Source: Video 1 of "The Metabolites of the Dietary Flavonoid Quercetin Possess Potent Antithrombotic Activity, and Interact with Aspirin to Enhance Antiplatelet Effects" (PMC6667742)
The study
The authors test how quercetin, a flavonoid found in food, and related compounds affect blood platelets. Most tests use human platelets or blood; one uses living mice, in which a laser injures the wall of a small artery (arteriole) in the cremaster muscle.

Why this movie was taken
It is the control example for the mouse experiment. The C57BL/6 mouse received only vehicle (distilled water) by gavage, twice a day for 48 hours, with a last dose on the morning of the experiment. It was anaesthetised, and its platelets were labelled with a DyLight 649 anti-GPIbα antibody. The red overlay is presumably this platelet label, and the grey image presumably shows the tissue in transmitted light; the file does not label the colours. Single panel, widefield intravital microscopy with a CCD camera. Images were captured before and after injury, but no clock is printed and the frame interval is not given. Scale bar 10 µm. The logo at top left is the publisher's.

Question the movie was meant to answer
Where does platelet signal appear around the laser injury in a control mouse, and how do its size, brightness and shape behave over time?

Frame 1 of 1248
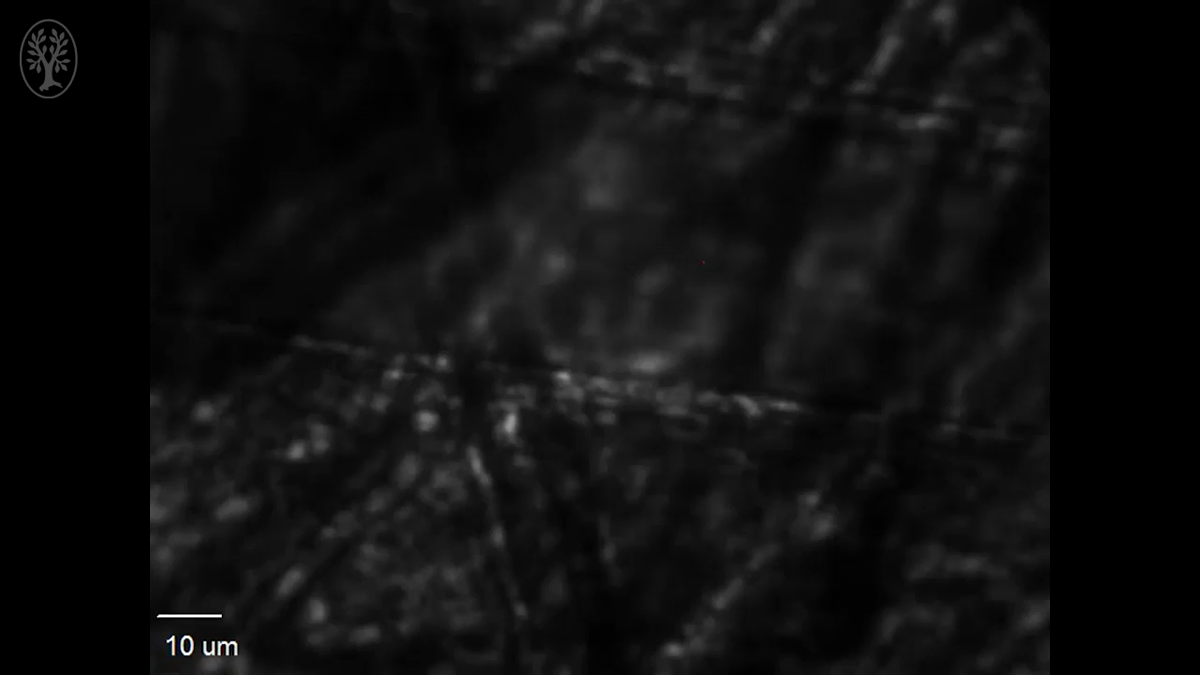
The vessel is an arteriole in the cremaster muscle. Its two walls run roughly parallel across the field, and the lumen between them, some 40-45 µm wide by the scale bar, carries fast blood that transmitted light renders only as a soft blur. The textured tissue beyond the walls is probably connective tissue and muscle.

Intact endothelium normally keeps platelets quiescent by releasing nitric oxide and prostacyclin, by degrading ADP, and by shielding the matrix beneath. In other laser-injury studies, damaged endothelium and exposed tissue factor drive thrombin generation. Thrombin, with ADP and thromboxane, activates platelets, whose αIIbβ3 integrins then bind fibrinogen and link them together, while flow shapes the growing mass and strips off loosely held cells. This vehicle-treated mouse should show how that balance plays out without quercetin.

Anti-GPIbα marks resting and activated platelets alike, so a bright patch will report local accumulation, not activation itself. At present no platelet mass is attached to either wall: the platelet channel shows only one isolated speck in the lumen, too small to call a platelet and possibly noise. Passing platelets are probably too dim or fast to register. The vessel therefore looks like a pre-injury baseline, although the frame does not mark when the laser fires.

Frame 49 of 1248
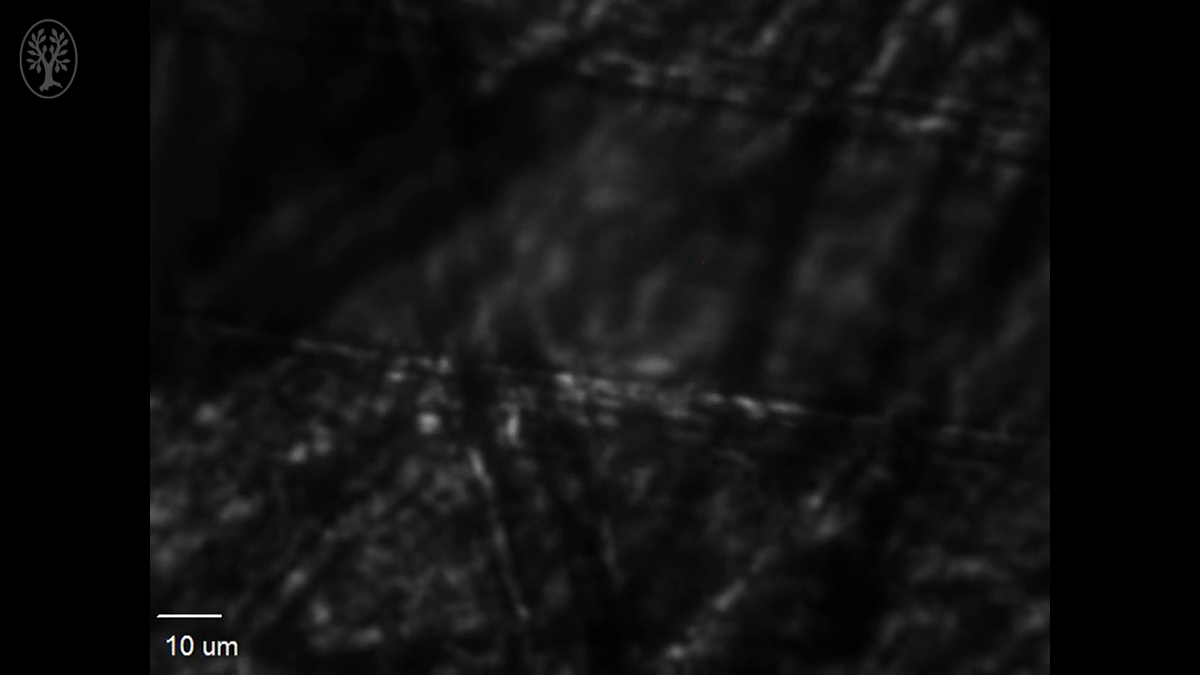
The arteriole is still in its resting state: no platelet mass has attached to either wall, and both walls keep their course and spacing. This fits an endothelium that still holds passing platelets quiescent, although an absence of adhesion cannot show which inhibitory signal is responsible. The blurred texture in the lumen shifts modestly without any lasting deposit at the wall, and the surrounding tissue changes only slightly, as small motion or focus drift in a living muscle would produce.

The lone speck in the platelet channel sits at exactly the same spot in the lumen as before. A free platelet would have been swept away by the flow, so this is most likely a fixed camera pixel, which strengthens the earlier suspicion of noise. The baseline for the anti-GPIbα label is therefore essentially empty, and any wall-attached signal that appears later can be read as newly accumulated platelets.

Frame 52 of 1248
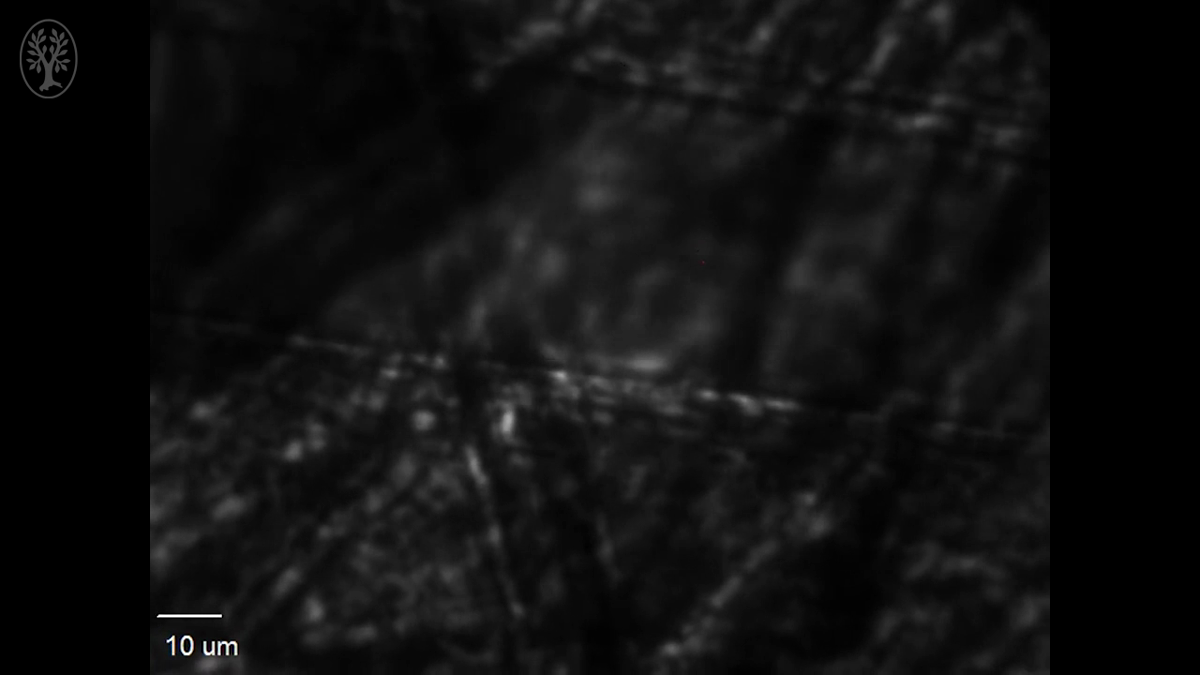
The arteriole stays quiescent, with no platelets attaching to either wall and no anti-GPIbα signal beyond the lone speck. Both walls and the surrounding connective tissue shift together by about 1 µm along the vessel, while the vessel keeps its width. A shared shift without narrowing argues against constriction of the arteriole's smooth muscle. It more likely reflects bulk movement of the living preparation, through breathing, the pulse or a twitch of the cremaster muscle, though a small stage movement would look the same.

The speck does not move with the tissue, nor is it carried off by the blood. This strengthens the reading that it is a camera pixel rather than a platelet stuck to the vessel. The bright streak along the lumen side of one wall is transmitted-light contrast without platelet label, so it is not evidence of injury or of a forming thrombus.

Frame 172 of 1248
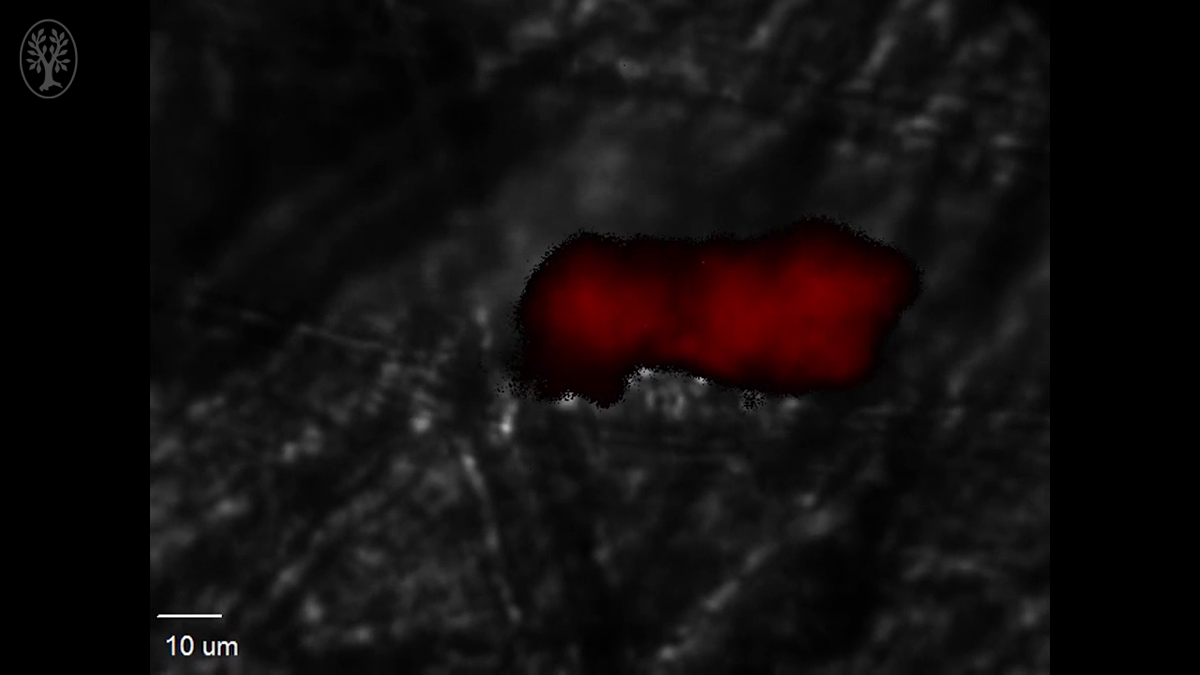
Platelets are now massing on the arteriole wall, and the resting phase is over. The wall changes first: between frames 124 and 127 its sharp edge breaks into a rough, bright texture over about 25 µm, probably the laser injury. By frames 136-139 the first anti-GPIbα signal appears at the downstream end of this stretch, and by frame 151 a low strip lies along it, joined to a thicker lobe. By frame 172 the signal is brighter and fills a mass about 60 µm long that spans half to nearly two-thirds of the lumen.

Growth this fast fits recruitment from flowing blood, probably driven by thrombin, ADP and thromboxane and held by αIIbβ3-fibrinogen bridges, though none of these is labelled. Rising brightness suggests more platelets stacked or packed together. Widefield blur enlarges the dim rim, and the few microns of signal beyond the wall line do not prove leakage.

The arteriole reacts too. Soon after the injury its walls upstream and downstream begin to close in, by 2-3 µm so far on the injured side, while the surrounding tissue stays put. Smooth muscle is probably starting to contract, perhaps through lost endothelial relaxants or platelet thromboxane and serotonin.

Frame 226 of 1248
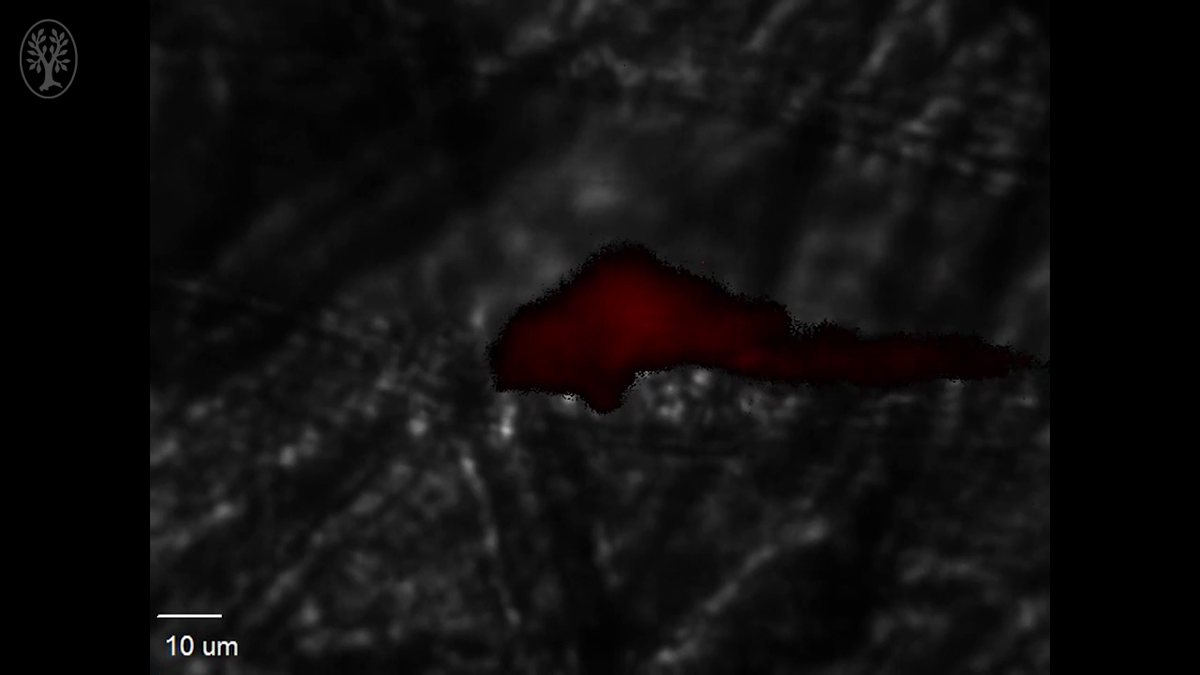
The thrombus passes from growth to net loss as flow strips platelets from its downstream side, while the arteriole constricts around it. Until about frame 190 the mass holds its bulk, with its downstream end edging along the vessel. By frame 199 that end stretches out and dims, and by frame 208 it trails out of view as a tapering tail with a narrow neck, probably an embolus being drawn off. By frame 226 a dimmer mound over the injury, still reaching about 20-25 µm into the lumen, remains with a thin tail along the wall. The direction of stretching suggests which way the blood flows.

In other laser-injury studies, a thrombin-activated core holds while a looser shell, recruited mainly through ADP and thromboxane, grows and then shrinks (PMC13004377). The surviving mound fits this, but the label cannot show activation. Its dimming suggests fewer platelets through its depth; bleaching alone would not reshape the mass.

Upstream and downstream of the injury, the wall on the injured side has now moved in by about 5 µm and the opposite wall by less. The injured stretch and the wall facing it hold their place, so the contraction is uneven. It may alter flow and shear, which the movie does not report.

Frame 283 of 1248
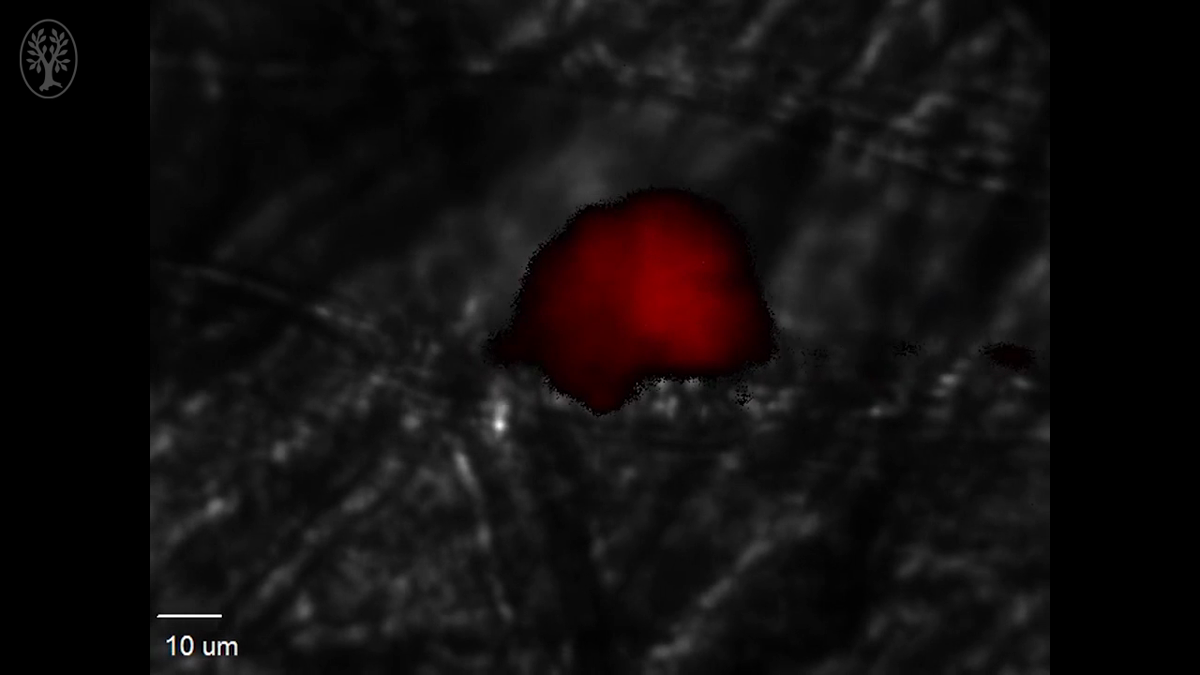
The thrombus sheds once more, then regrows, so the net loss at frame 226 was one swing of a cycle rather than a lasting switch. By frame 244 its bulk has shifted downstream as a low, elongated mass. Between frames 244 and 247 most of that bulk is lost at once, leaving a smaller mound with a thin tail, and from frame 262 fragments of that tail move off downstream. The mound then refills quickly into a brighter dome, reaching about 28-30 µm into the lumen by frame 283. Blood therefore still flows past and delivers platelets.

The anchor over the injury hardly moves, so the remaining platelets probably still provide a sticky, agonist-releasing surface. The brightest signal lies in the downstream half, where newly caught platelets may collect in slower flow or older ones may be pushed. The dimmer base could reflect less thickness, poorer antibody access or GPIbα loss.

Regrowth happens in a constricting arteriole. On either side of the injury the walls now lie only about 30 µm apart instead of about 45, while the injured segment stays wide and so bulges between two narrowed ones. Because the tissue outside keeps its position and detail, a focus change explains this poorly; contracting smooth muscle fits better.

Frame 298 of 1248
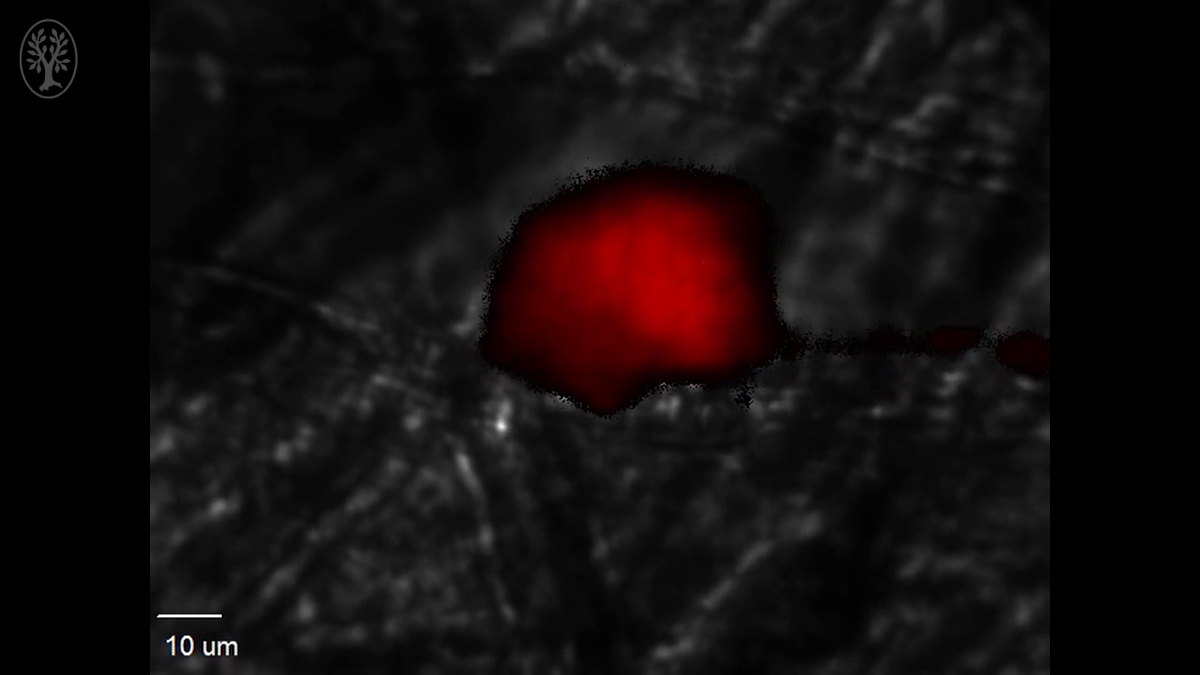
The thrombus is still gaining platelets, and now mainly on its upstream and lumen-facing sides. The sloping upstream shoulder fills out by several microns and the mass reaches about 32 µm into the lumen, roughly three quarters of its width, while the downstream edge barely advances. This weakens the earlier idea that new platelets collect chiefly in the sheltered downstream side: the flow-exposed faces also capture them. Anti-GPIbα signal brightens and its bright zone spreads upstream, suggesting more platelets through the depth. Blur from a brighter mass widens the dim rim, but the almost unchanged wall-side edge argues against glare alone.

From about frame 288, faint patches downstream join into a beaded strand along the wall, and one patch creeps a few microns downstream. That is far slower than arteriolar blood, so these platelets are probably tethered or rolling near the wall, perhaps shed from the mound. The bulk does not detach here, so capture outpaces loss, even though narrowing probably raises local shear.

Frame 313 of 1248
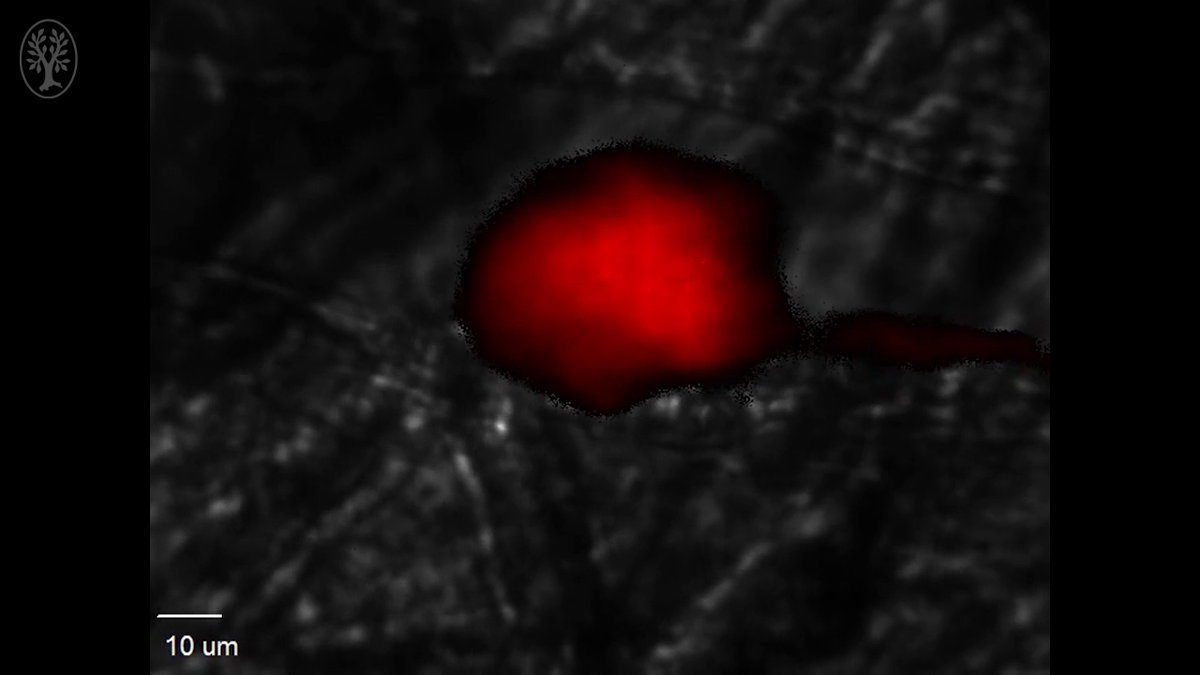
The thrombus is still capturing platelets faster than it sheds them, and its flow-facing sides lead again. Its upstream face and its crest each advance about 3-4 µm, with the quickest upstream swelling between about frames 303 and 308. The upstream face rounds outward above its foot on the wall, as expected if new platelets bind to platelets already in the mass rather than to fresh injured wall. Anti-GPIbα signal also brightens upstream, so this is more than a spreading outline. The mass now leaves only about 7 µm of lumen uncovered in this view, although blood may still pass above or below it.

Downstream, the flank gains a wider dim margin and its wall-side corner draws out, while the beaded strand thickens into a nearly continuous band joined by a faint neck. Flow is probably pulling loosely held platelets into this tail, though local capture could add some. No large piece breaks free, and the wall-side anchor stays put.

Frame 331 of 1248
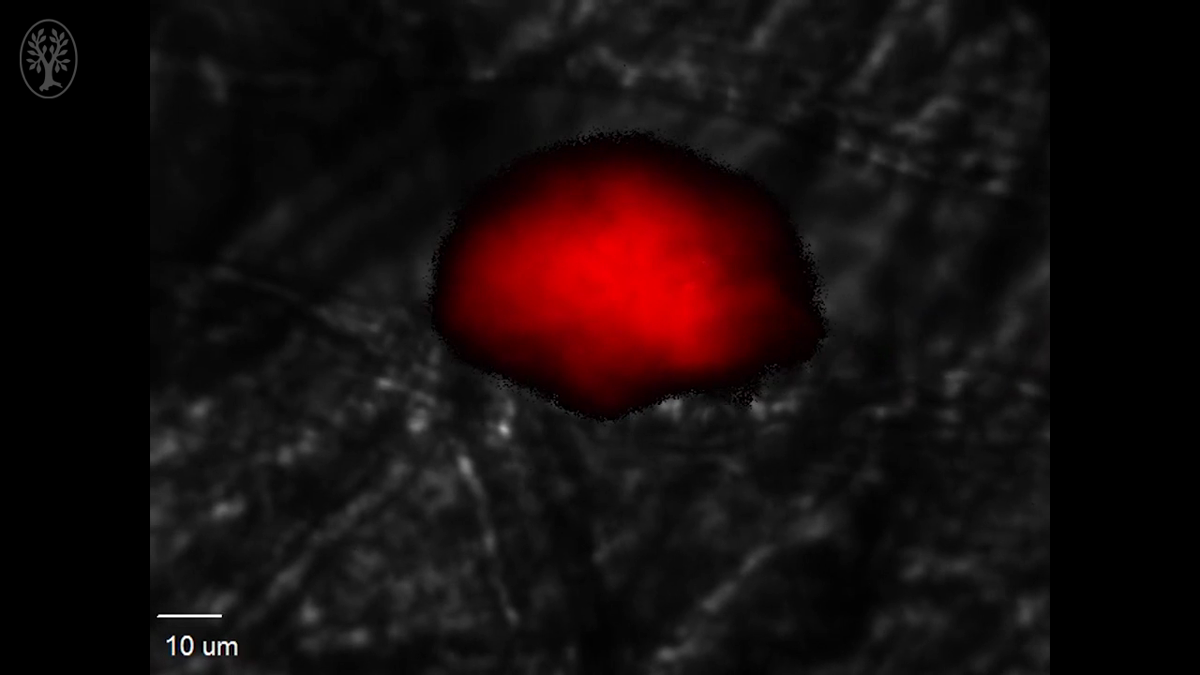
The thrombus loses its downstream tail yet keeps growing, so shedding at its edge no longer costs it the main mass. Up to frame 322 the band of platelets shifts a few microns downstream and its neck thins. By frame 325 the band is gone, leaving no detectable anti-GPIbα signal on that stretch of wall. So sudden a loss, without prior fading, fits weak tethers giving way and flow carrying the platelets off; firm adhesion to that wall now looks unlikely.

The mound meanwhile gains about 4 µm upstream and 5-6 µm downstream, but only about 1 µm at its crest. Rapid flow through the narrowed gap probably limits retention there. The notch on its downstream flank fills into a rounded shoulder, where sheltered flow may retain platelets, although some could be older cells pushed from the mound. Brighter signal on both flanks supports added platelets, while the wall-side anchor stays put.

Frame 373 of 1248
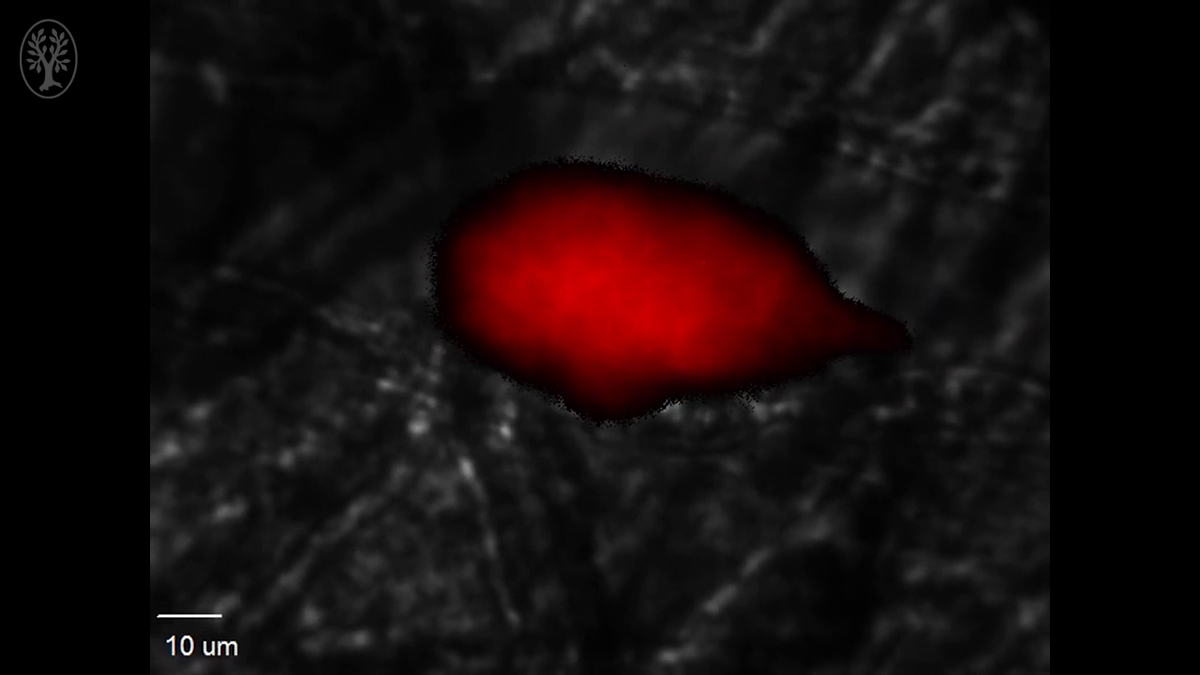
The thrombus first gains a little more, then yields to flow again. Until about frame 349 total anti-GPIbα signal still rises by about a tenth, so platelets are still arriving as the downstream shoulder draws into a point. After that the crest sinks about 4 µm toward the injured wall, and by frame 373 the downstream end has stretched about 13 µm along the vessel, narrowing from about frame 358 into a thin tail. This tail lies several microns off the wall, so it is probably held by the mound's own platelets. The upstream edge advances about 2 µm and then gives it back, and the wall-side anchor stays put, as expected if a firm base holds while looser outer platelets shear downstream.

From about frame 352 anti-GPIbα signal dims across the mound, by about a sixth. Stretching and loss of platelets could explain this, with focus or bleaching contributing; contraction alone would more likely pack the label and brighten it. No free fragment is seen, though small ones could pass unseen. The uncovered lumen widens from about 7 to 11 µm. The earlier view that edge shedding no longer costs the main mass was premature.

